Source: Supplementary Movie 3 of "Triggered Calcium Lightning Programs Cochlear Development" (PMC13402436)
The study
The authors image calcium in freshly isolated cochleae of early postnatal rats and mice, before hearing begins. They study calcium activity in the inner supporting cells of Kölliker's organ, a transient structure beside the inner hair cells, and its relation to cochlear development.

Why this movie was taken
It is part of testing a way to stimulate single, randomly chosen inner supporting cells with a focused femtosecond laser (800 nm; a region of about 3 × 3 µm scanned once for 500 ms). Green is a calcium indicator, brighter when calcium rises; probably the dye Cal-520 in rat tissue, but the frames do not say (GCaMP6s mice were also used). Four panels show separate fields at different laser powers: 19 mW (top left), 22 mW (top right), 28 mW (bottom left) and 36 mW (bottom right). Red squares probably mark the laser targets; they are not explained. Confocal imaging; each panel has its own clock, from about 2 s to about 3 min 42 s–4 min 10 s. Tissue orientation differs between panels. Scale bar 50 µm.

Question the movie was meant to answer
What, if anything, happens to calcium in the tissue after laser stimulation, where, and does it differ with laser power?

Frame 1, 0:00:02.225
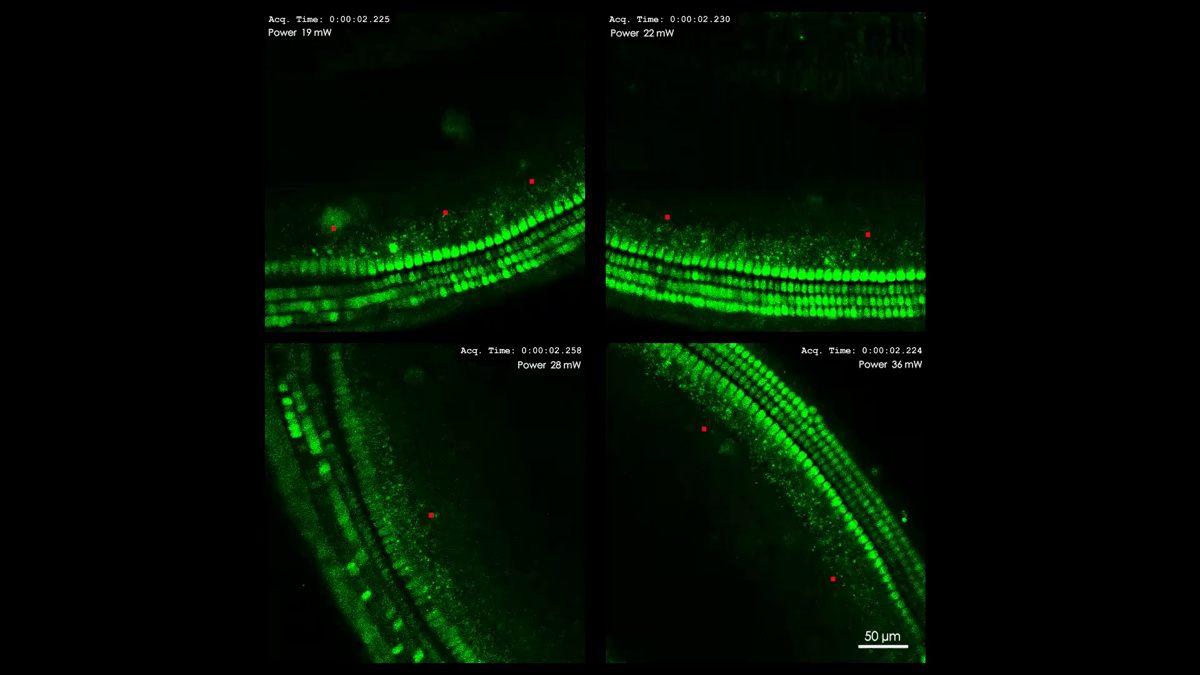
This is the developing organ of Corti, with one row of inner hair cells separated by a dark strip of poorly labelled pillar cells from the outer hair cell rows. On the inner hair cells' other side lies Kölliker's organ, a sheet of inner supporting cells, where all the red squares sit (three at 19 mW, two at 22, one at 28, two at 36).

In other work on prehearing cochleae, these supporting cells spontaneously release ATP. It acts on P2Y1 receptors, releasing calcium from internal stores, and the signal spreads by further ATP release and gap junctions. The resulting chloride and potassium efflux depolarises nearby inner hair cells, driving auditory nerve activity before sound is heard. The experiment asks whether exciting one supporting cell can start such a response, and how much laser power it takes.

For now most of Kölliker's organ is quiet: its cells are nearly dark apart from fine puncta near the inner hair cells. The hair cells' stronger signal probably reflects indicator loading and focus as much as calcium. Faint patches, including one beside the leftmost 19 mW target, could be spontaneous calcium activity, early responses or out-of-focus material; one frame cannot distinguish these, or show whether the laser has fired.

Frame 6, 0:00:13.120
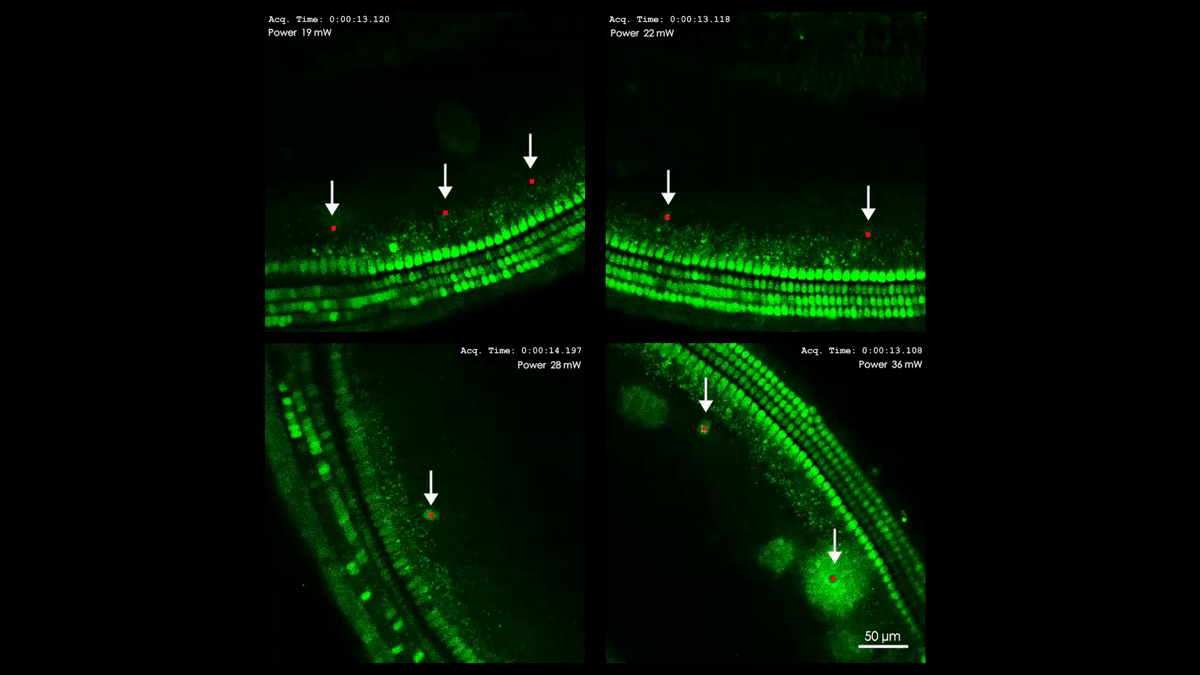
Laser stimulation has probably just happened, and the supporting cells' responses differ with power. Arrows appear over the targets at about 8.6–9.7 s; every clock then skips 3.4–4.5 s instead of the usual 1–2 s, as expected if imaging paused for the laser. After the gap, at 13–14 s, calcium has risen at the 28 mW target and both 36 mW targets, but not clearly at 19 or 22 mW. Two responses are still about one cell wide; around the other 36 mW target, calcium has risen across roughly 60 µm of Kölliker's organ. That spread within about 4.5 s (at least 7 µm/s) suggests the struck cell recruited its neighbours, probably through ATP release and gap junctions. The other 36 mW cell may have been struck later in the pause, or may respond more slowly. How the light raises calcium (membrane leak, store release or mild injury) is not shown.

Spontaneous activity continues: the patch beside the 19 mW target was already fading before the arrows appeared, so it was probably not a laser response. At 36 mW, two untargeted patches arose by 3–5 s, one at the field edge, and the other then widened and dimmed; a third began near the wave before the target visibly responded. The hair cells show no clear change.

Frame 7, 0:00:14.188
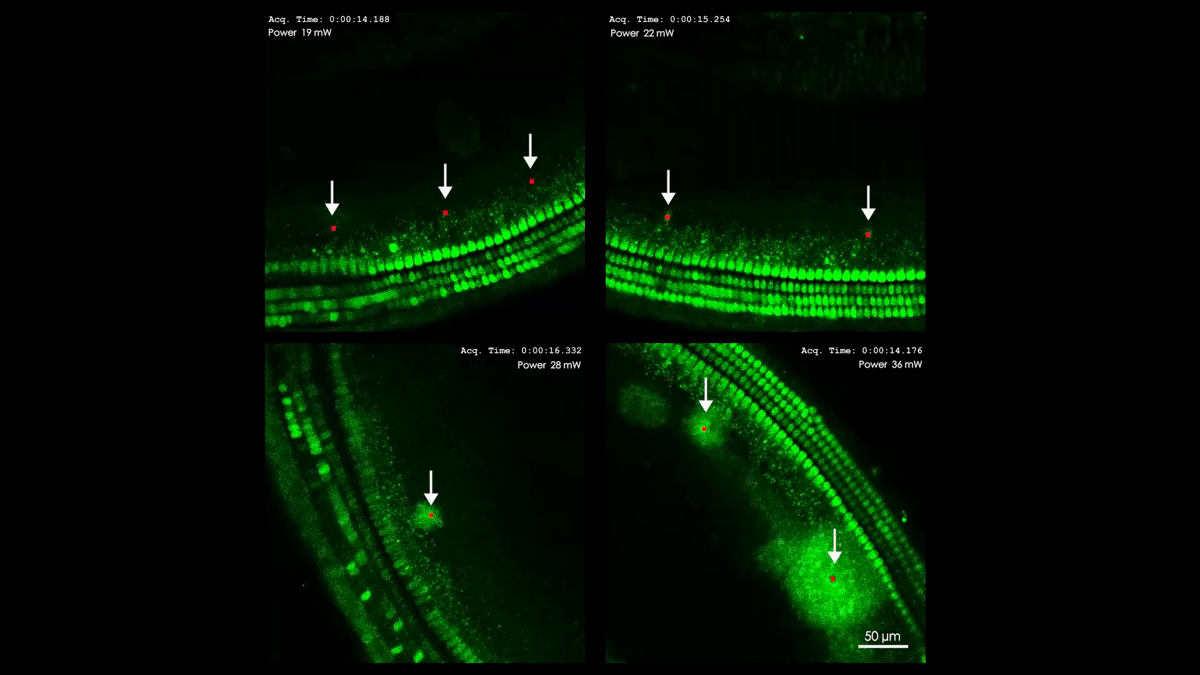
Calcium is now spreading from cell to cell at all three targets that had responded, so the struck supporting cells are recruiting their neighbours. At 36 mW, the one-cell response has grown to about 40 µm across in 1.1 s, its front moving roughly 10–15 µm/s, so that cell's wave is late rather than confined. The larger 36 mW wave has reached about 100 µm and merged with the neighbouring untargeted patch, so that margin may not be all laser-driven. The 28 mW response also spread, to about 30 µm, but over 2.1 s, perhaps 5 µm/s.

Such speeds fit ATP released and re-released between cells, probably with gap-junction help, though the frames cannot separate these routes. Faster spread at 36 mW may reflect more ATP released, but there are only three targets.

At 22 mW, the targets show at most a faint rim of calcium; at 19 mW, none, while the untargeted patch there fades. The inner hair cells beside the waves show no clear calcium change.

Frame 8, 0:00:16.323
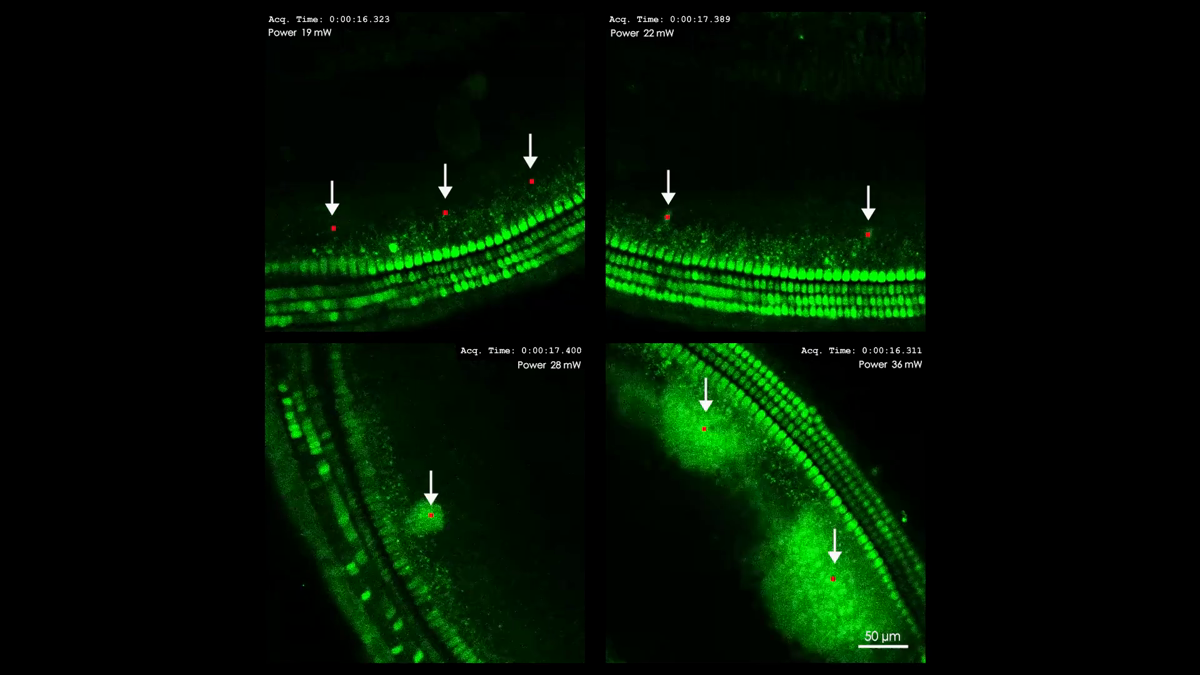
At 36 mW, calcium waves are still recruiting supporting cells at a roughly steady pace, as expected if each cell renews the signal rather than only receiving a fading pulse from the struck cell. The later wave has grown from about 40 to 90 µm across in 2.1 s, its front still advancing at about 12 µm/s. It has reached the dimming untargeted patch beside it. The larger wave now spans at least 150 µm along Kölliker's organ, and its brightest cells lie away from the target, so the peak of activity has probably moved outward. Faint calcium between the waves suggests they may soon meet.

At 28 mW, the wave spreads more slowly, to about 35 µm at roughly 4 µm/s, perhaps because less ATP was released.

The 22 mW targets keep only a faint rim of calcium, with no spread. At 19 mW the targets stay silent; a small new patch over 100 µm away is probably spontaneous, suggesting that this tissue can still respond. Inner hair cells beside the waves show no clear change.

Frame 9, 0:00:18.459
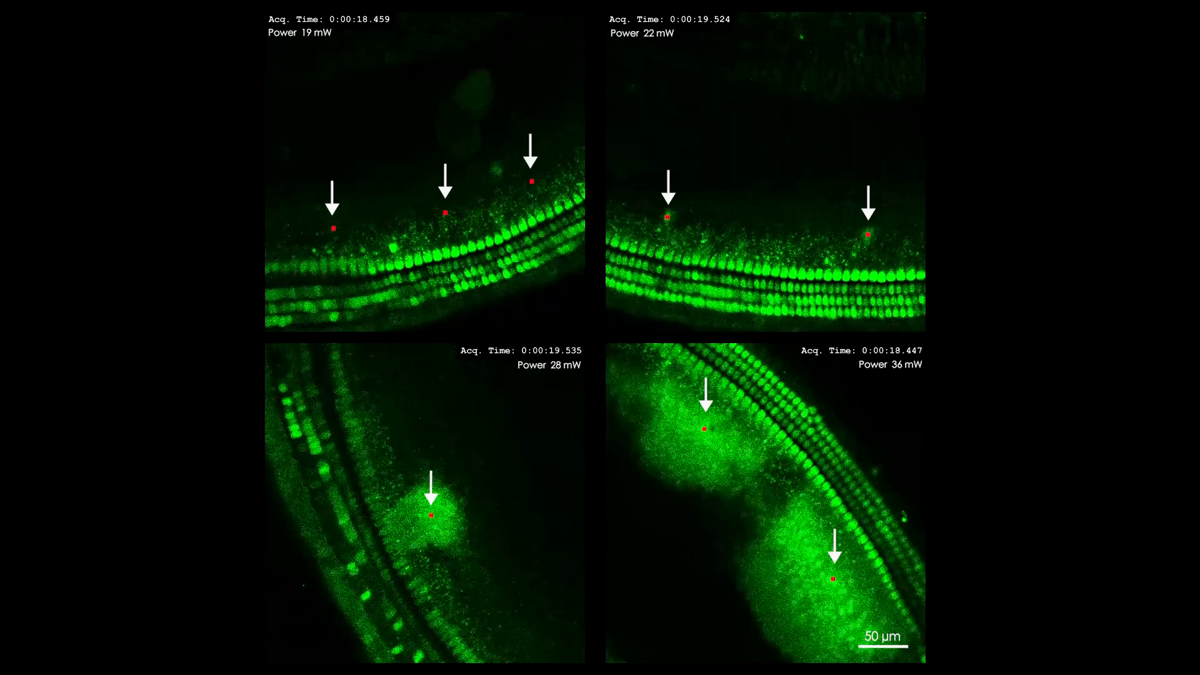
The 28 mW wave has sped up and is now recruiting supporting cells almost as fast as the 36 mW waves. It doubled from about 35 to 70 µm across in 2.1 s, a front speed of roughly 8 µm/s, and has reached the cells near the inner hair cells. This weakens my earlier link between lower power and slower spread: power may mainly affect whether and when a wave starts, after which the tissue's own ATP release and gap junctions probably carry it.

At 36 mW, both fronts still advance at about 10 µm/s, leaving only a narrow, dim gap between them.

At 22 mW, the rims of calcium are slightly clearer but stay about one cell wide, perhaps a response below the threshold for recruiting neighbours. At 19 mW, the targets remain silent. The distant patch has grown to roughly 40 µm, and a single untargeted cell has lit up about 35 µm from the nearest target; both are probably spontaneous. Inner hair cells show no clear change.

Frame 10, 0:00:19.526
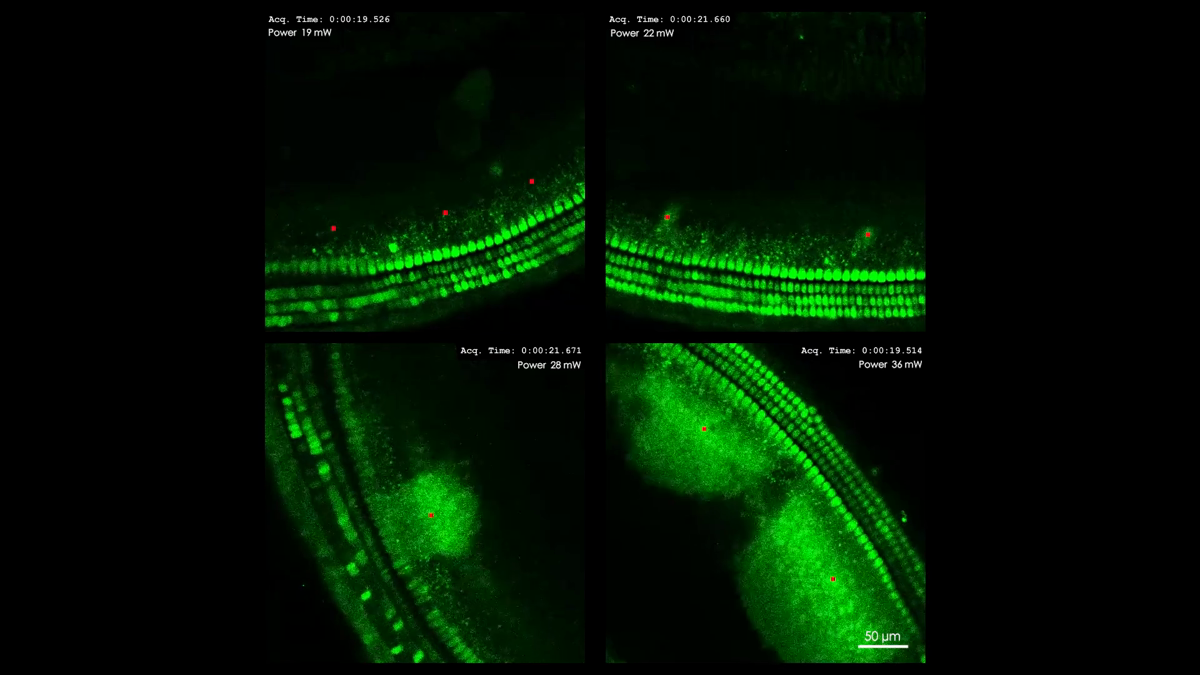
Calcium has begun to extend beyond the 22 mW targets, so these weak responses were slow rather than simply stuck, which qualifies my earlier suggestion that they stayed below the spreading threshold. Over 2.1 s, both rims became faint streaks, about 25–30 µm long at one target and shorter at the other, running roughly across the sensory epithelium. Calcium may be filling tall, tilted supporting cells or entering one or two neighbours; a true wave would have to keep widening.

At 28 mW, the wave has grown from about 70 to 95 µm, its front advancing at up to about 7 µm/s, faster away from the inner hair cells than along its notched lower margin. Neighbours therefore do not respond equally, perhaps because of uneven coupling or receptor sensitivity.

At 36 mW, both waves still expand, but their free edges move only about 4–8 µm/s, possibly starting to slow, with faint calcium bridging the gap. The 19 mW targets remain silent beside the persistent untargeted cell and patch. Inner hair cells show no clear change.

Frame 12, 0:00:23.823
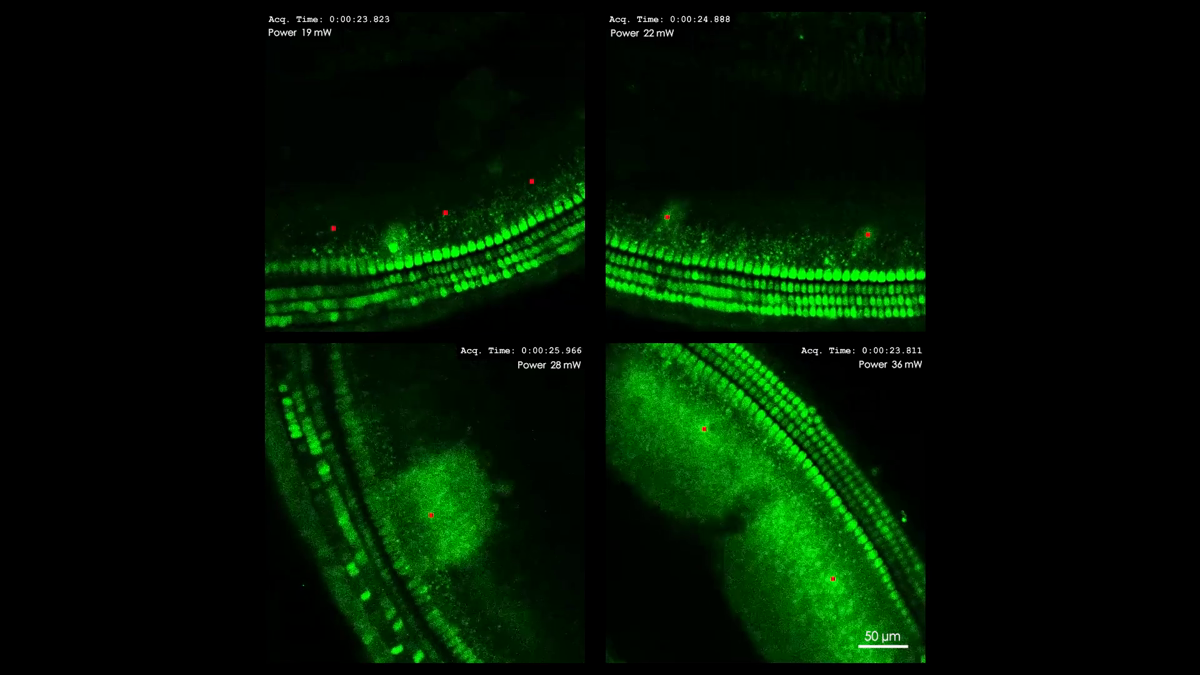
The two 36 mW waves have now met, so calcium is raised along a nearly continuous stretch of Kölliker's organ beside the inner hair cells. The last gap is a dark notch farther from the hair cells, where supporting cells may be less responsive or still recovering from earlier activity. The meeting zone is no brighter than the rest. Outer edges now advance at only about 4–5 µm/s, supporting the suspected slowing, and most recruited cells are dimming, probably as pumps clear calcium.

At 28 mW, the wave has widened to roughly 105–120 µm, also at about 4 µm/s, with one small patch lit just beyond its front. Cells near the inner hair cells are already fading, so recovery follows the front.

The 22 mW streaks have dimmed without widening much: these responses stayed local. At 19 mW, an untargeted patch about 25 µm wide, over 50 µm from any target, appeared beside the hair cells, probably spontaneously, while the older ones faded. Inner hair cells show no clear change.

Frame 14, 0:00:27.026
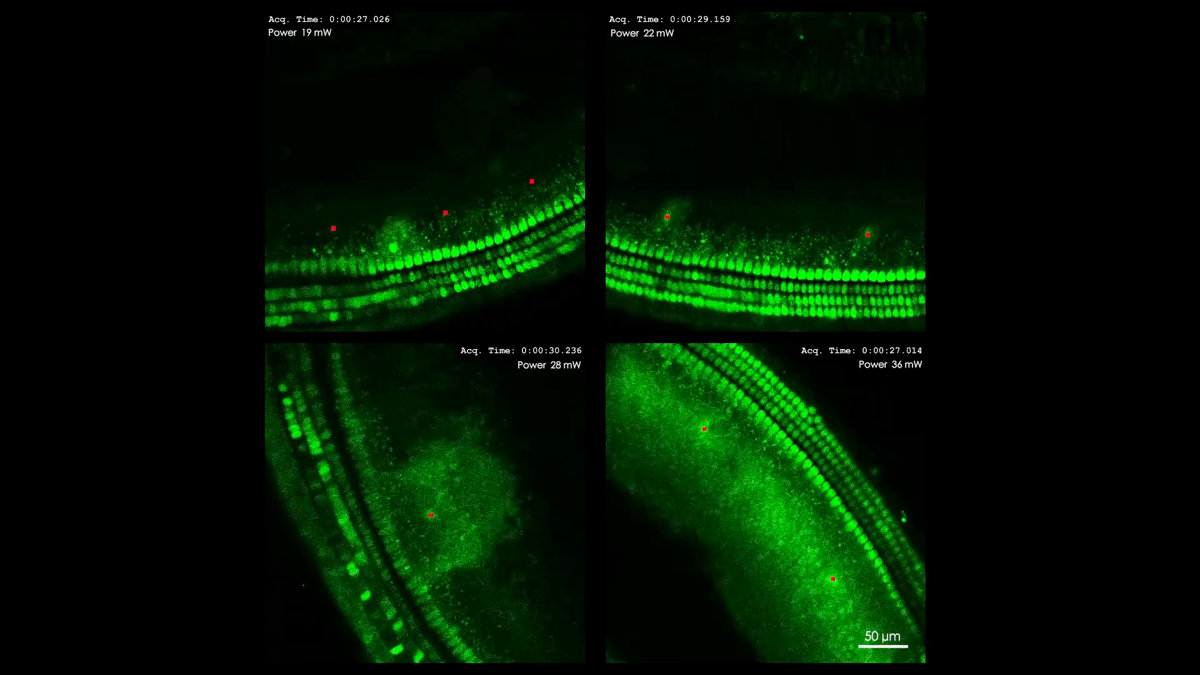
Recruitment is nearing its limit at 28 mW, and recovery is taking over. The front moved about 12 µm away from the hair cells in the first 2 s, absorbing the small patch ahead of it, then only about 7 µm in the next 2 s, while the whole territory dimmed. Probably too little ATP now reaches cells at the edge to trigger store release quickly, while pumps clear calcium behind them.

At 36 mW, calcium has risen in the dark notch, so those cells were reached late rather than being unresponsive or refractory, as I had suggested. The merged band is fading and its outer edge has nearly stopped. Small bright spots persist at the targets, perhaps because the struck cells clear calcium slowly or were mildly injured.

The 22 mW streaks keep fading without spreading. At 19 mW, the untargeted patch widened from about 25 to 35–40 µm while dimming, like a small spontaneous wave. The targets there stay silent, and inner hair cells show no clear change.

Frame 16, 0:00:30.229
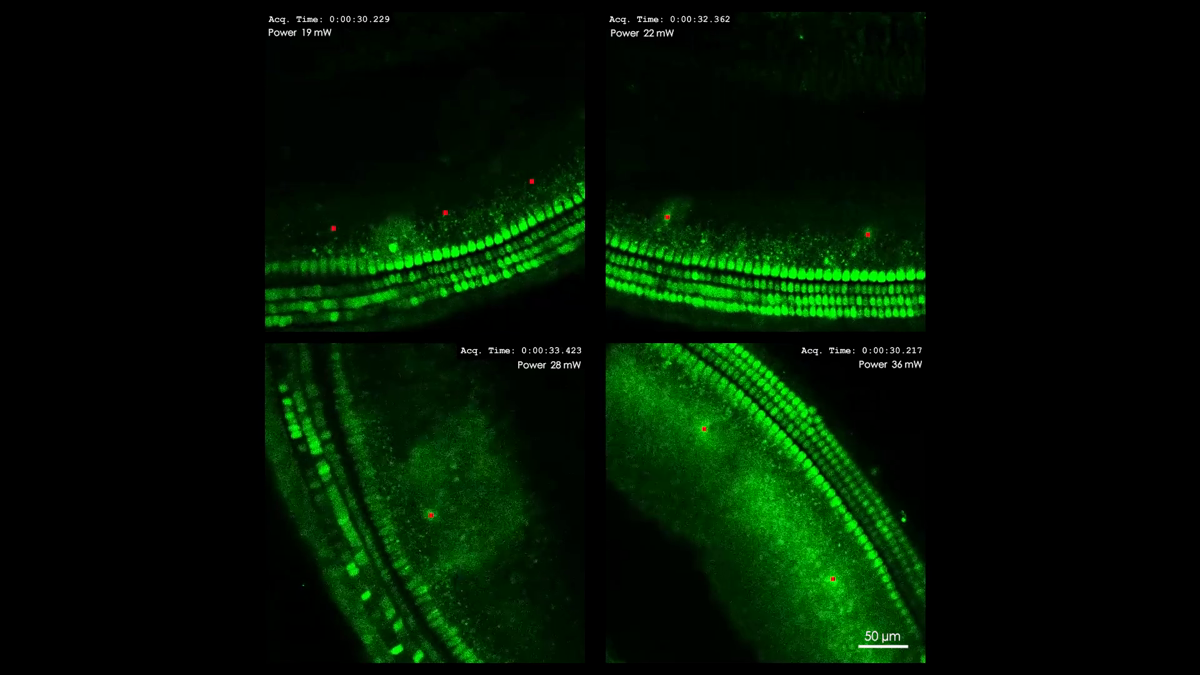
Recovery now dominates in the recruited supporting cells, and what persists is calcium at the struck cells themselves. At 28 mW the territory dims as a whole while its front, away from the hair cells, still creeps outward about 10 µm in 3 s, roughly 3–4 µm/s, about half its earlier speed. This is expected if too little ATP reaches new cells to make them release their own promptly.

At 36 mW the merged band keeps fading with its outer edge almost fixed. It fades more around the earlier-fading target than in the stretch toward the other, so clearance is uneven.

As their neighbours fade, small halos stand out at the 28 mW and 36 mW targets. Those cells probably have a sustained leak or injury, unlike the transiently recruited cells, though photodamage fluorescence could add to this.

The faint 22 mW responses persist without spreading, and the untargeted 19 mW patch fades. The 19 mW targets stay silent; inner hair cells show no clear change.

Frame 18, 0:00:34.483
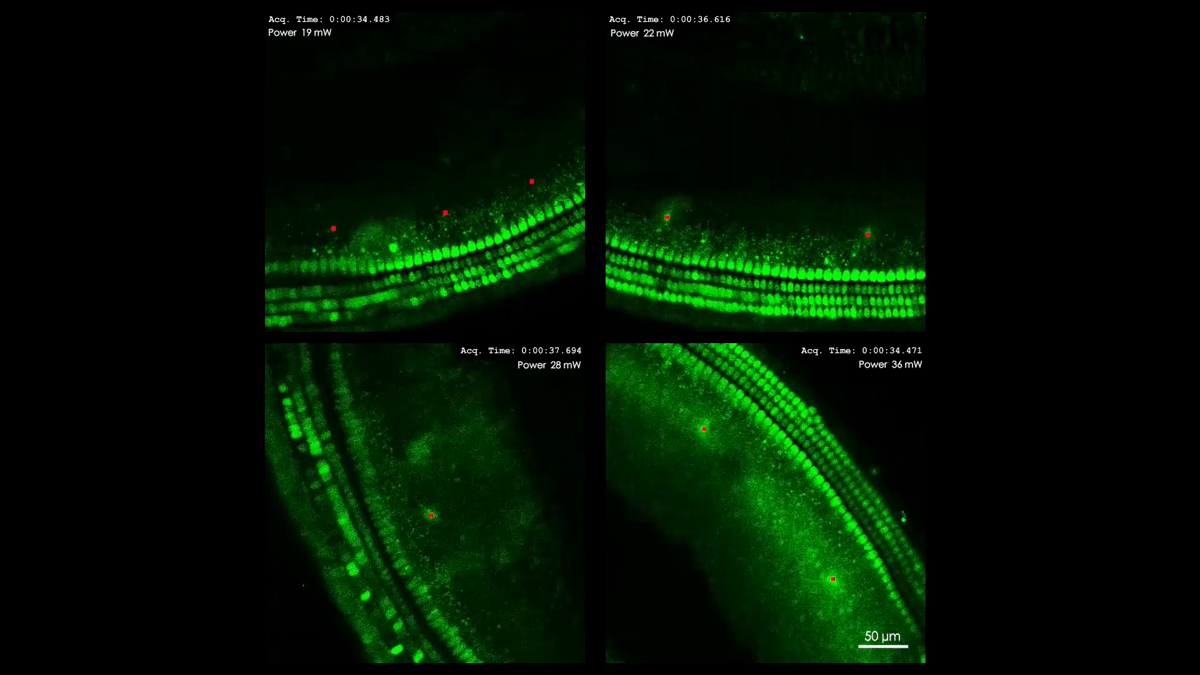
Most recruited supporting cells are returning to rest while the tissue's own activity resumes. At 28 mW the wave territory has nearly gone dark, leaving a faint outer rim, so the last-recruited cells recover last. Within 2.1 s, a patch about 20-25 µm wide brightened near the edge of that territory facing the hair cells, roughly 65 µm from the target, and it persists. These cells probably released calcium again, spontaneously or from lingering ATP, which would mean their stores and receptors recover quickly.

At 36 mW the band keeps dimming, most clearly away from the hair cells. The halos at the struck cells persist at both 28 and 36 mW, supporting a sustained leak or injury.

At 19 mW the untargeted patch was travelling rather than simply fading, as I had said: it widened along the hair cells, then dimmed behind as its centre shifted about 20 µm in 4.3 s (roughly 5 µm/s). This is probably a small spontaneous wave.

The 22 mW responses remain local, and inner hair cells show no clear change.

